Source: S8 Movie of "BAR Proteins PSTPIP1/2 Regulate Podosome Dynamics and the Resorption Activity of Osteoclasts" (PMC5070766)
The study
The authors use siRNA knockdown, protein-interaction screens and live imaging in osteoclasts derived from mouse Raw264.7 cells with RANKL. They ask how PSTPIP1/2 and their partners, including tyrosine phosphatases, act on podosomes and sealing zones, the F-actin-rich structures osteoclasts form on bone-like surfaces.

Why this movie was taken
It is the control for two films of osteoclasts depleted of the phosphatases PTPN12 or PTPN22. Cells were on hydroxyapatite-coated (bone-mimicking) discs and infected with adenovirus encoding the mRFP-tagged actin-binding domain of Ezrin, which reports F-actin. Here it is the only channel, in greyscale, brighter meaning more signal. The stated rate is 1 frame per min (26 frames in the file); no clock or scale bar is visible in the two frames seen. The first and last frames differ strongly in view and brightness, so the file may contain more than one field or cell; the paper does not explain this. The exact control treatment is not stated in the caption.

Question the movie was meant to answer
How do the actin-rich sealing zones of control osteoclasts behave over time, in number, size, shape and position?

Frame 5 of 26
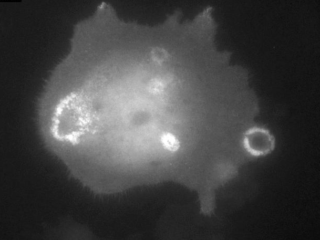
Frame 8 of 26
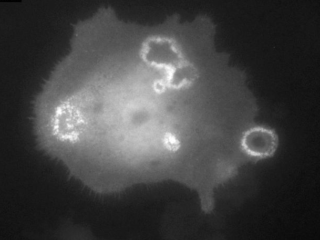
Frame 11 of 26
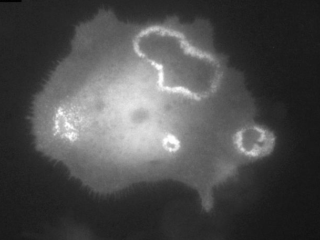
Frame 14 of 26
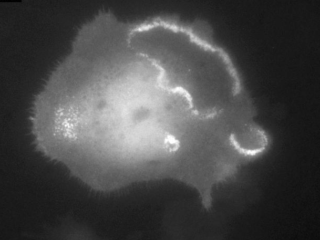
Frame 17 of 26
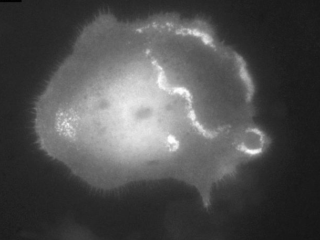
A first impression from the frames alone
Sealing-zone fronts vanish where they meet, and facing walls also open before visible contact. Seen: the wall shared by two rings is present at frame 8 and gone at frame 9, while the outer belt stays continuous. At frames 13-14 the fused zone and the marginal ring lose the stretches that face each other across a gap. Established: podosome rings expand by outer assembly and inner loss. Inference: loss on contact resembles mutual annihilation of fronts in an excitable medium with a refractory wake. Paired opening at a distance would need a diffusible inhibitor, depletion of a shared component, or membrane tension. There is only one paired opening, so chance is not excluded.

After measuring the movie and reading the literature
Bone-eating cells' actin rings merge, sometimes opening first
In a control osteoclast two growing actin rings lost their shared wall within a frame of touching, and two other structures later opened towards each other while still apart, but only 2 of 10 close encounters we inspected opened before touching, so this may be chance, and similar behaviour is published for other actin waves.

Limits first. The claim that facing walls open before contact needs a count of facing against non-facing walls. The count I could run shows no facing bias in any of three other control movies, and its outlines are contaminated by cell edges. Among ten close encounters I picked by eye, two opened before touching. Cause was not tested.

What is seen. Both events are in the pixels of S8. Two new rings touch at frame 8; their shared wall falls from 226 to 152 to 135 grey levels over two frames while the common outer belt stays whole. The marginal ring then loses the wall towards the fused zone: NW contrast 65 at frame 8, 27 at 13, 9 at 14, while its south wall rises from 108 to 144. Focus, bleaching, drift or repeats cannot do this to one side of a ring. The matching break in the fused zone is visible but weakly measured.

What must be corrected. The ring's wall fades over about four frames. The fused zone also opens on a side facing nothing. The lost wall rebuilds from 6 to 48 by frame 19, then dips again, and a new inner front forms in the same ring. A long refractory wake is ruled out; a short one is not.

Does it repeat? In six hand-picked contacts, three lost the wall cleanly (one in S8, two in S1), one was ambiguous and two did not; one S1 pair later re-formed a cross-wall in its neck. Opening before contact has one good repeat: in S11 the large zone's facing wall drops from 87 to 55 in two frames with the neighbour about 28 px away, then the two join. That zone also thins on its outer side, so even this case is not purely facing. In S6 two nearly touching rings keep their walls for several frames and shrink apart.

Meaning. Fusion on contact is what one expects of zones that grow outside and dissolve inside, as the source paper says. Opening at a distance could reflect a used-up shared component, an inhibitor, or luck; luck is the likeliest for frames 13-14.

Known? The passages and Figs 1, 3, 4 and 6 examined do not discuss ring encounters; S4 Fig, which shows this experiment, is unavailable. Dorsal ruffles fuse, spiral and annihilate about 12 micrometres before contact, and a review already treats sealing zones as actin waves. What remains new is two examples in two control osteoclasts.

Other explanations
1) Independent turnover, facing alignment by chance (55% for f13-14). For: fused zone also opens on its non-facing side; the S11 zone also thins on its outer right side at f21-23, not only where it faces the ring; walls facing a neighbour at 8-25 px vanish no more than others of the same object in S1 0.061 v 0.038, S6 0.030 v 0.034, S11 0.058 v 0.038 (p 0.13, 0.19, 0.69; fewer objects higher than lower in each: 70/84, 24/46, 14/22). Against: S8 itself 0.120 v 0.036, p 0.015, and S10 p 0.006, both with repeated frames of few objects and cell-edge objects included; the pooled loss rate at gaps of 8-20 px is also higher facing than non-facing in S1, S10 and mostly S6. 2) Margin or tension effect (10%). For: ring sits on the cell edge. Against: its edge-side wall remains (E 87, 64 at f13-14). 3) Unseen contact through dim actin (10%). For: small compressed frames, 1 per min. Against: no bridge visible. 4) Focus, bleaching or scaling (under 3%). Against: far wall of the same ring brightens. 5) Long refractory wake: against, wall rebuilds in about 4 frames and inner fronts appear within 1-2 frames (S1 f1-4); a wake of 1-3 min is not excluded.

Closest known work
Nearest: PMC4289068 (opened, passages). Circular dorsal ruffles on fibroblasts fuse and annihilate on collision, can annihilate about 12 micrometres before contact, form spirals; a limited conserved species is proposed. Same: both halves of this finding and its explanation. Differs: dorsal ruffles in fibroblasts, not podosome-based zones. PMC5979552 (opened, passages): review proposing that sealing zones arise from self-organised actin waves and stating that actin assembly in osteoclasts often fuses and splits. Same cell type and idea; opening at a distance not found in passages read. PMC12111861 (opened, passages): similar proposal; no collision analysis found. PMC5070766 (source, opened). Abstracts only, not opened: PMC5765046, PMC2851664, PMC1779809. Left as new: two examples, in two control osteoclasts, of sealing-zone walls opening before contact.

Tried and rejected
A check polar plot: ring centres wrong; redone by hand in a check. A check wall-loss test: finds S8 f13 (0.77 v 0.23; object label not checked by image) and S11 f22 (0.49 v 0.01), but includes cell-edge and debris objects and treats repeated frames as independent, so neither its nulls nor its positives are firm. A check closed-ring test: missed both visible events, so its null (16 events, mean rank 0.445, p 0.25) does not count. A check gap measurement: caught cell edge and debris, rejected. Encounters were picked by eye from the viewed frames, not exhaustively. Not run: clean pair census with edges excluded and one count per event. Cannot be run here: phosphatase, integrin or inhibitor reporters and perturbations. Pixel size of S8 not stated; gaps kept in pixels.

